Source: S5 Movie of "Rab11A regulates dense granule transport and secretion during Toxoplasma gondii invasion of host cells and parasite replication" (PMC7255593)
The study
The authors use live and fixed imaging and an inducible inactive form of Rab11A to ask what this GTPase does in the parasite, both while it replicates inside host cells and when it is extracellular. In other eukaryotes Rab11 proteins take part in membrane trafficking.

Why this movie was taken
It is part of the basic description of where Rab11A is in living parasites, here together with actin. Intracellular tachyzoites (RHΔKu80 background) grouped in a vacuole express wild-type Rab11A fused to mCherry (red; level controlled by a ddFKBP tag and the inducer Shield-1) and, by transient expression, an actin chromobody fused to Emerald GFP (Cb-E, green), which labels filamentous actin. No actin drug is mentioned for this movie. Panels, left to right: Rab11A, CbE (actin), merge. Spinning-disk confocal with a super-resolution module, both channels taken simultaneously, 2 frames per second; the printed clock runs from 0.00 to 14.50 s. No scale bar is visible in the frames seen.

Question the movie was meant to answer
How are the Rab11A and F-actin signals distributed in intracellular parasites, does either change over time, and is there any spatial relation between them?

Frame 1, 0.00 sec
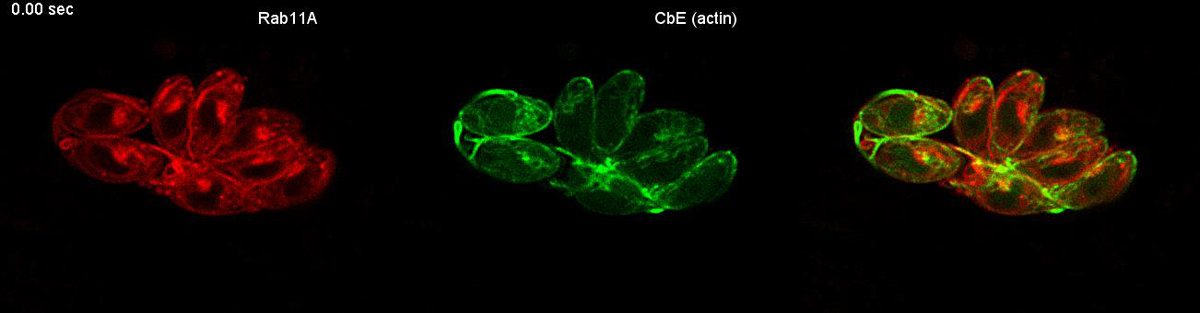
These are Toxoplasma tachyzoites replicating inside a host-cell vacuole, each a polarised cell with a secretory apical end and a basal end that can stay joined to its sisters. About eight lie in this plane, several pointing outward from a shared centre, as expected of clonal siblings. In other eukaryotes, Rab11 GTPases direct vesicles from the Golgi and recycling endosomes to the plasma membrane, often along cytoskeletal tracks. In Toxoplasma, known F-actin pools include one at the apical, Golgi-associated side of the nucleus and one in the residual body that joins the siblings (PMC6372287).

Rab11A is concentrated in one compact patch per parasite, beside a dark oval that is probably the nucleus, so the patch likely marks the Golgi/endosomal region; overexpressed Rab11A is known to gather partly in an endosome-associated compartment (PMC2622761). It also lines the cell periphery, with fainter cytoplasmic signal and small spots at some tips. The chromobody reports actin along the periphery, in fine internal strands, and in a bright hub where parasites converge, probably the residual body. One strand runs from the hub to the pair at one side, another to a second actin junction beside the far outer sibling. The merge shows partial overlap at the periphery, the hub and some internal patches, which is proximity, not proof of interaction. Chromobodies could stabilise filaments, although no such effect was detected in tachyzoites (PMC5375643). The coming seconds will test whether these pools move, and whether they move together.

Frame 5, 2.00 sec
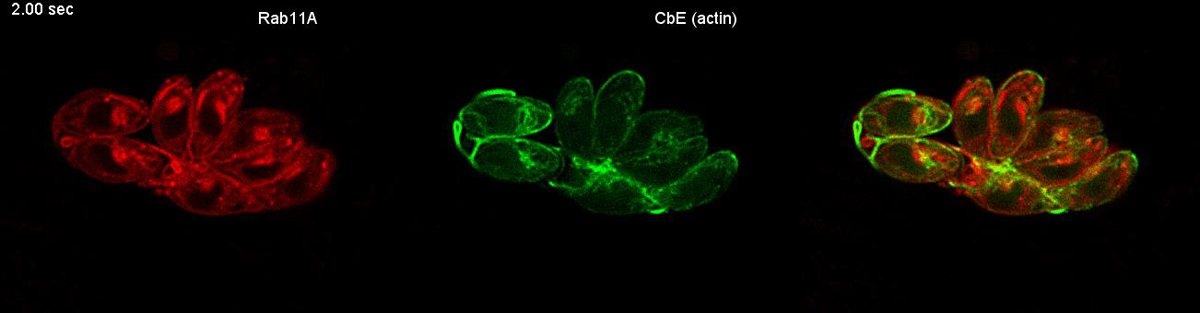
The parasites hold still for these two seconds while their finer actin is remodelled, so two actin populations with different stabilities share the vacuole. The thick bundles around the side pair and the strand joining them to the central hub keep their form, as expected of cross-linked or bundled filaments. In contrast, the delicate strands inside the parasites change from frame to frame: in the outer siblings, drawn-out strands near the Rab11A patch give way to a more speckled mesh. The hub's edges also shift, and the branched junction below it thins. Rapid filament turnover, sliding by myosin, or drift through the thin focal plane could each contribute; slight bleaching may explain some dimming.

The Rab11A patches stay beside the nuclei, consistent with a steady organelle, whereas small Rab11A spots between patch and tip in one upright parasite rearrange. These may be vesicles, but half-second sampling does not let me follow one along an actin strand. Internal actin remains next to several patches even as its pattern changes.

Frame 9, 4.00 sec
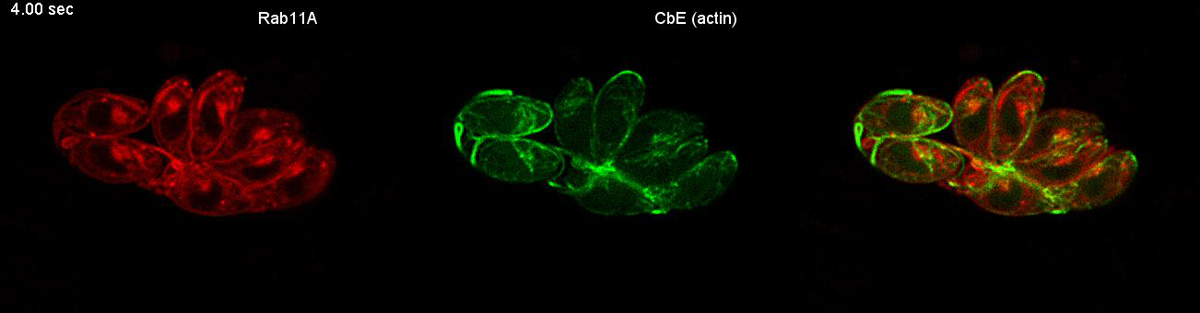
Rab11A's large compartments hold steady while its small carriers come and go on a half-second scale, as expected of an organelle that exchanges vesicles with its surroundings. In the more upright parasite the elongated patch stays along the nucleus, whereas dots between it and the tip rearrange and a pair at the tip persists. Near the hub, a spot on a strand between siblings is gone by 2.50 s, and another further along stays put until 3.00 s, then disappears by 3.50 s. These could be vesicles that docked, fused or left the focal plane; no directed run can be traced.

F-actin keeps remodelling around the stable patches: in the upper side parasite, strands beside the patch blur into a mesh and are drawn out again by 4.00 s. The hub and its strand to the side pair endure, but the crossing filaments and dense spot near the far outer sibling thin, so some thicker actin changes too, unless it drifted out of plane. Actin stays close to several patches, without visibly moving in step with Rab11A.

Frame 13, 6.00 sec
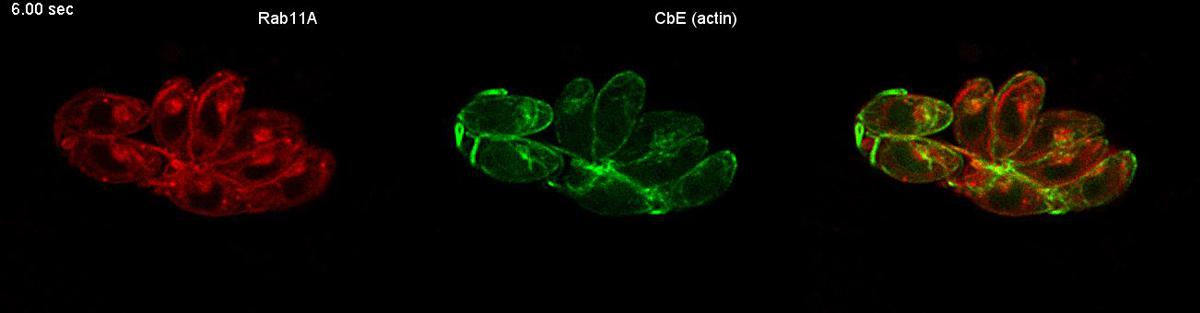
A Rab11A carrier appears to make a directed run, outward along the border between the two upright parasites. A faint spot on this border at 5.00 s lies farther from the hub at 5.50 s and farther again, now bright, at 6.00 s, covering about a tenth of a parasite length in that second. It keeps beside the cortical actin line of the larger parasite, as a vesicle carried along the cortex would, but no individual filament track is resolved and its first position is faint.

F-actin around the Golgi-region patches is a flexible or constantly rebuilt scaffold. In the lower side parasite, a strand leaves the patch at 4.00 s, ends in a bright dot at 4.50 s, is continuous at 5.00 s, is reduced mostly to the dot at 5.50 s, and returns as a forked strand at 6.00 s. A persistent bundle bending through the focal plane, or local disassembly and regrowth, would look the same. A thick bundle changes too: the one along the upper side parasite's flank loses about a fifth of its length, from the end nearer the hub, while the rest stays bright. Depolymerisation, sliding or tilt could each do this. The cortical actin arc at the larger upright parasite's tip dims by about a quarter, by turnover or drift. A Rab11A-rich swelling stays where the connecting strand meets the hub.

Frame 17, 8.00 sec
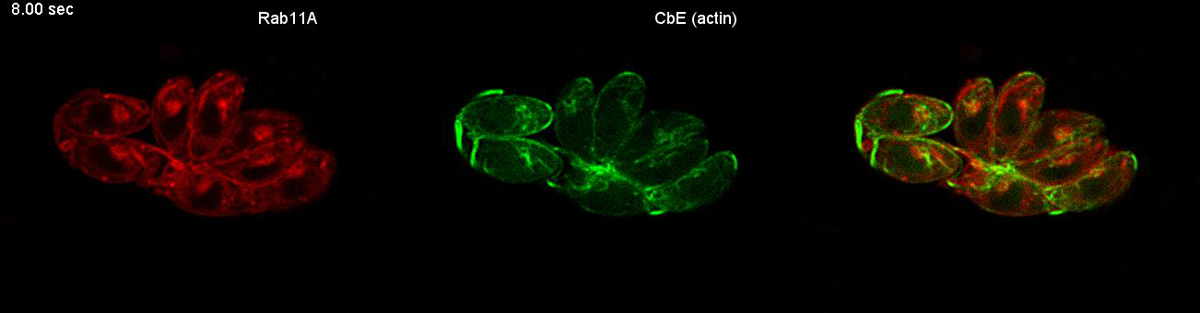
The Rab11A carrier on the border between the upright parasites continues outward past 6.00 s: it is farther along at 6.50 s and nearly at the free margin at 7.00 s, having covered about a fifth of a parasite length in the two seconds since 5.00 s. By 7.50 s it can no longer be identified, so fusion, departure from the plane and dispersal are all possible. Five successive positions in one direction, beside the larger parasite's cortical actin, favour transport over random flicker, without showing that actin carries it. A second spot, nearer the hub on the same border, holds its place from 6.50 s, though it dims at 7.50 s, as a docked vesicle might.

F-actin strands meanwhile reorganise against Rab11A patches that stay put. In the parasite just below the hub, actin gathers beside the patch by 7.00 s, curves around it at 7.50 s and partly opens by 8.00 s; in the smaller upright parasite it forms a cup beside the patch at 8.00 s. This shows close apposition, not attachment. The forked strand in the lower side parasite remains throughout. The larger upright parasite's patch narrows to a bright head and thin tail, and its neighbour's becomes uneven from 7.50 s, by rearrangement or tilt. Its cortical actin arc brightens only slightly at 7.00 s and is dimmer than before by 8.00 s, so its loss is not reversed.

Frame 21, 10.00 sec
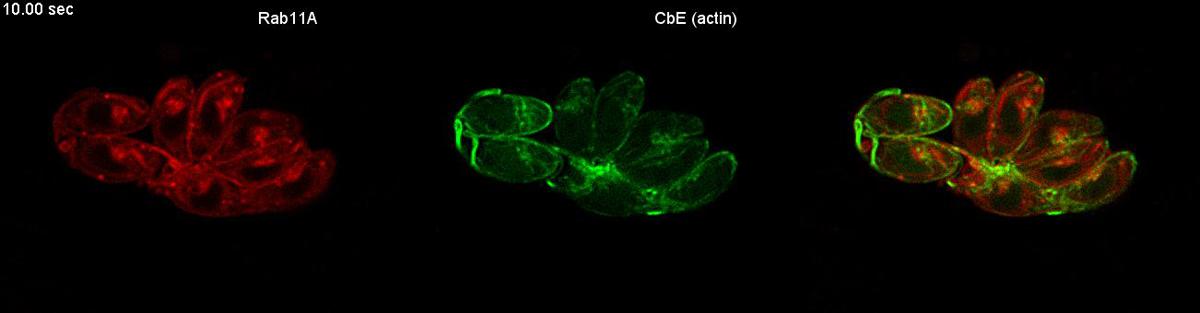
Thick actin structures are now being lost as well as fine ones, so stability among the bundles is uneven. The strand joining the hub to the second junction, beside the far outer sibling, has fallen to about half the contrast it had at 6.50 s and is barely continuous by 10.00 s. The cortical arc at the larger upright parasite's tip falls to about half its 8.00 s brightness by 9.50 s. Neighbouring bundles stay bright, so uniform bleaching does not explain these losses; depolymerisation, sliding or movement out of the plane could. The hub, its strand to the side pair and the pair's outer bundles remain, although the flank bundle is little more than half its initial length.

F-actin near the Golgi-region Rab11A patches also loses its sharp strands while the patches stay, so the organelle's position does not visibly depend on any one filament bundle over seconds. In the lower side parasite, the forked strand is a compact mass with a fine extension at 8.50 s, a short bright piece at 9.00 and 9.50 s, and diffuse by 10.00 s. In the smaller upright parasite, the cup beside the patch fills in at 8.50 s and loosens. The upper side parasite instead draws actin into strands by 10.00 s. On the border between the upright parasites, the Rab11A spot lies nearer the hub at 9.50 and 10.00 s than at 9.00 s, but a second spot at 10.00 s leaves its identity uncertain.

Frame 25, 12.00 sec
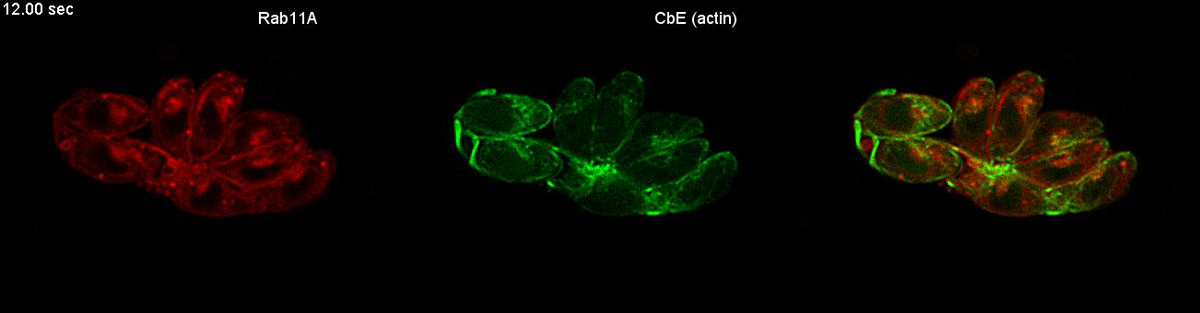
The Rab11A pool now shows two behaviours along the borders between siblings: carriers that stay put and one that moves a little. A spot between the two upright parasites holds its position from 10.50 to 12.00 s, as a tethered or docked vesicle would, and another has stayed on the outer cortex of the lower side parasite since 6.00 s. A short actin segment brightens right beside the upright-border spot at 11.00 to 12.00 s, though most of that border's actin line is faint, so filaments lie next to a docked carrier without visibly moving it. On the border running out from the hub beneath the neighbouring parasite, a spot sits slightly closer to the hub at each of 11.00, 11.50 and 12.00 s, by less than a tenth of a parasite length in all. This fits short-range transport, although three time points cannot exclude different vesicles appearing in turn.

That parasite's Rab11A patch separates into a bright focus and a band at 11.00 s, then becomes more compact again, while the larger upright parasite's wedge keeps its head and tail. F-actin remodels faster: the junction near the far outer sibling branches into a broad mesh by 10.50–11.00 s, while its strand to the hub is nearly gone, and actin in the upper side parasite curls around its patch at 11.50 s, then loosens. The hub persists; the shortened flank bundle loses still more length.

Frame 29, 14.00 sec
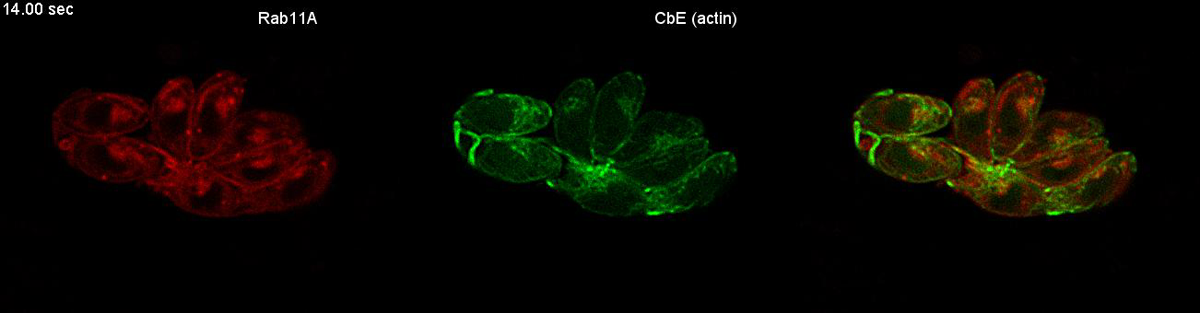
F-actin returns to the border between the two upright parasites near the hub, so the network at the siblings' basal ends is being remodelled as well as the mesh around the Golgi region. This border carried a continuous actin line until about 9.50 s and had faded. At 12.50 s a bright stub stands at the hub's edge; at 13.00 s a thin strand runs on from it toward the Rab11A spot, and by 14.00 s the stub is brighter, with only a thin, patchy line beyond. Polymerisation, a bundle sliding outward, or one tilting into focus could each explain this.

The Rab11A spot on that border keeps its place whether the actin beside it is strong or faint, which favours a tethered carrier; another spot beside it, inside the larger parasite, is seen only at 14.00 s. The spot that had drifted toward the hub on the neighbouring border shifts slightly back at 13.00 s, then stays bright in one place to 14.00 s. Its movement was therefore short and not sustained, and it may now be docked. The patches of both upright parasites change shape but stay beside their nuclei. The flank bundle of the upper side parasite stops shortening and stays at a little under half of its initial length.

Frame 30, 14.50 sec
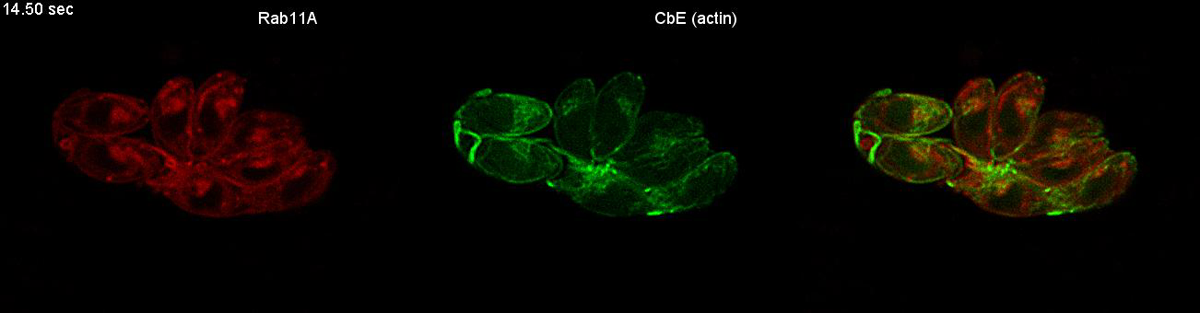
A Rab11A spot is suddenly present close to the hub on the border beneath the upper of the far siblings, while the spot that had been stationary farther out on that border is dimmer. A carrier may have jumped hubward by about a seventh of a parasite length in half a second, or split, or a different vesicle may have come into focus; one frame cannot decide. The docked spot between the upright parasites dims but stays, and its neighbour inside the larger parasite remains.

F-actin beside the Golgi-region Rab11A patches rearranges in this same half second. In the lower side parasite, the short bright rod gives way to thin strands forming a wedge against the cortex; in the smaller upright parasite, a curled tuft becomes a short straight rod with dots; and the upper side parasite's knots spread into a more even mesh. Unbundling, myosin-driven sliding or tilt could each do this. The hub, its strand to the side pair and the stub on the upright border persist, so some thick actin is more stable than the mesh, though the flank bundle has shortened and the strand to the second junction has faded.

Overall, the movie shows proximity of Rab11A and dynamic F-actin near the Golgi region and hub, and one carrier running along an actin-lined border. It does not show that carrier bound to a filament, or that either component depends on the other.

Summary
Toxoplasma siblings share a vacuole and remain joined by F-actin, while each keeps one main Rab11A compartment beside its nucleus, probably Golgi/endosomal. Rab11A also lines the periphery and marks small, carrier-like spots. From 0.00 to 14.50 s the parasites barely move, and the actin hub and its strand to the side pair persist. Other thick actin does not: the upper side parasite's flank bundle shortens by more than half (0.00–12.00 s), the larger upright parasite's tip arc brightens to 4.00 s then falls to about a third by 9.50 s, and the strand from the hub to a second junction largely fades (6.50–12.00 s).

Finer actin near the Rab11A patches changes within half-second intervals. In the lower side parasite it forms a forked strand (6.00–8.00 s), a compact rod (9.00–9.50 s), a diffuse patch (10.00 s) and a wedge of thin strands (14.50 s). Rab11A patches change shape but stay in place. One Rab11A spot runs outward along the border between the upright parasites, about a fifth of a parasite length in two seconds (5.00–7.00 s). Others hold still, on that border (10.50–14.50 s) and on the lower side parasite's cortex (6.00–14.50 s). One moves slightly toward the hub (11.00–12.00 s), then stays (13.00–14.00 s). Turnover, myosin-driven sliding and focus drift remain possible causes of the actin changes. Known Rab11 functions make vesicle delivery plausible here, but no fusion is seen.

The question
The movie answers this partly. Distribution is clear at 0.00 s and throughout: Rab11A occupies a patch by the nucleus, the periphery and spots, while F-actin forms a periphery, internal mesh, hub and connecting strands. Change is also clear: fine actin rearranges around Rab11A patches that stay put (over four frames, its pattern changes two to four times as much as theirs), some thick actin is lost, and Rab11A spots come, go, dock and in one case run. The spatial relation is recurrent proximity with partial overlap, near the patches (curving strands at 7.50 s), at the hub, and along the border where the carrier runs beside cortical actin (5.00–7.00 s). Binding to filaments and dependence are not shown, because individual tracks are not resolved and nothing was perturbed.

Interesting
1. The side pair may be oriented opposite to the upright siblings. Its Rab11A patches lie toward the hub, with thick actin and a ring-like Rab11A-positive body at the outer ends (0.00 and 14.50 s). The Golgi lies apical to the nucleus in tachyzoites (PMC7880465), so if the patches mark it, this is a separate basal junction or residual body. Another actin junction lies beside the far outer sibling, and its strand to the hub fades during the movie, so the vacuole may hold several basal junctions with changing connections. Position is clear, identity uncertain; apical, basal and Golgi markers in a z-stack would test it.

2. Most thick bundles outlast the mesh, suggesting different crosslinking or turnover, but the flank bundle loses length from one end while the rest stays bright. I am fairly confident of both, not of their cause: end depolymerisation, sliding or tilt would look alike. Volumetric imaging, photobleaching marks on the bundle and formin perturbation could separate these explanations.

3. Rab11A patches hold position while neighbouring actin reorganises, so their anchoring may not need any single filament bundle over seconds. Actin as a whole still matters, since actin and myosin F are required for apical positioning of the Golgi and post-Golgi compartments, and Toxoplasma microtubules stay at the pellicle (PMC7880465). A mesh whose filaments are individually replaceable would fit both. Confidence is moderate, because actin outside the plane is unseen. Fast volumetric imaging with a Golgi marker, before and after acute actin disruption, would test this.

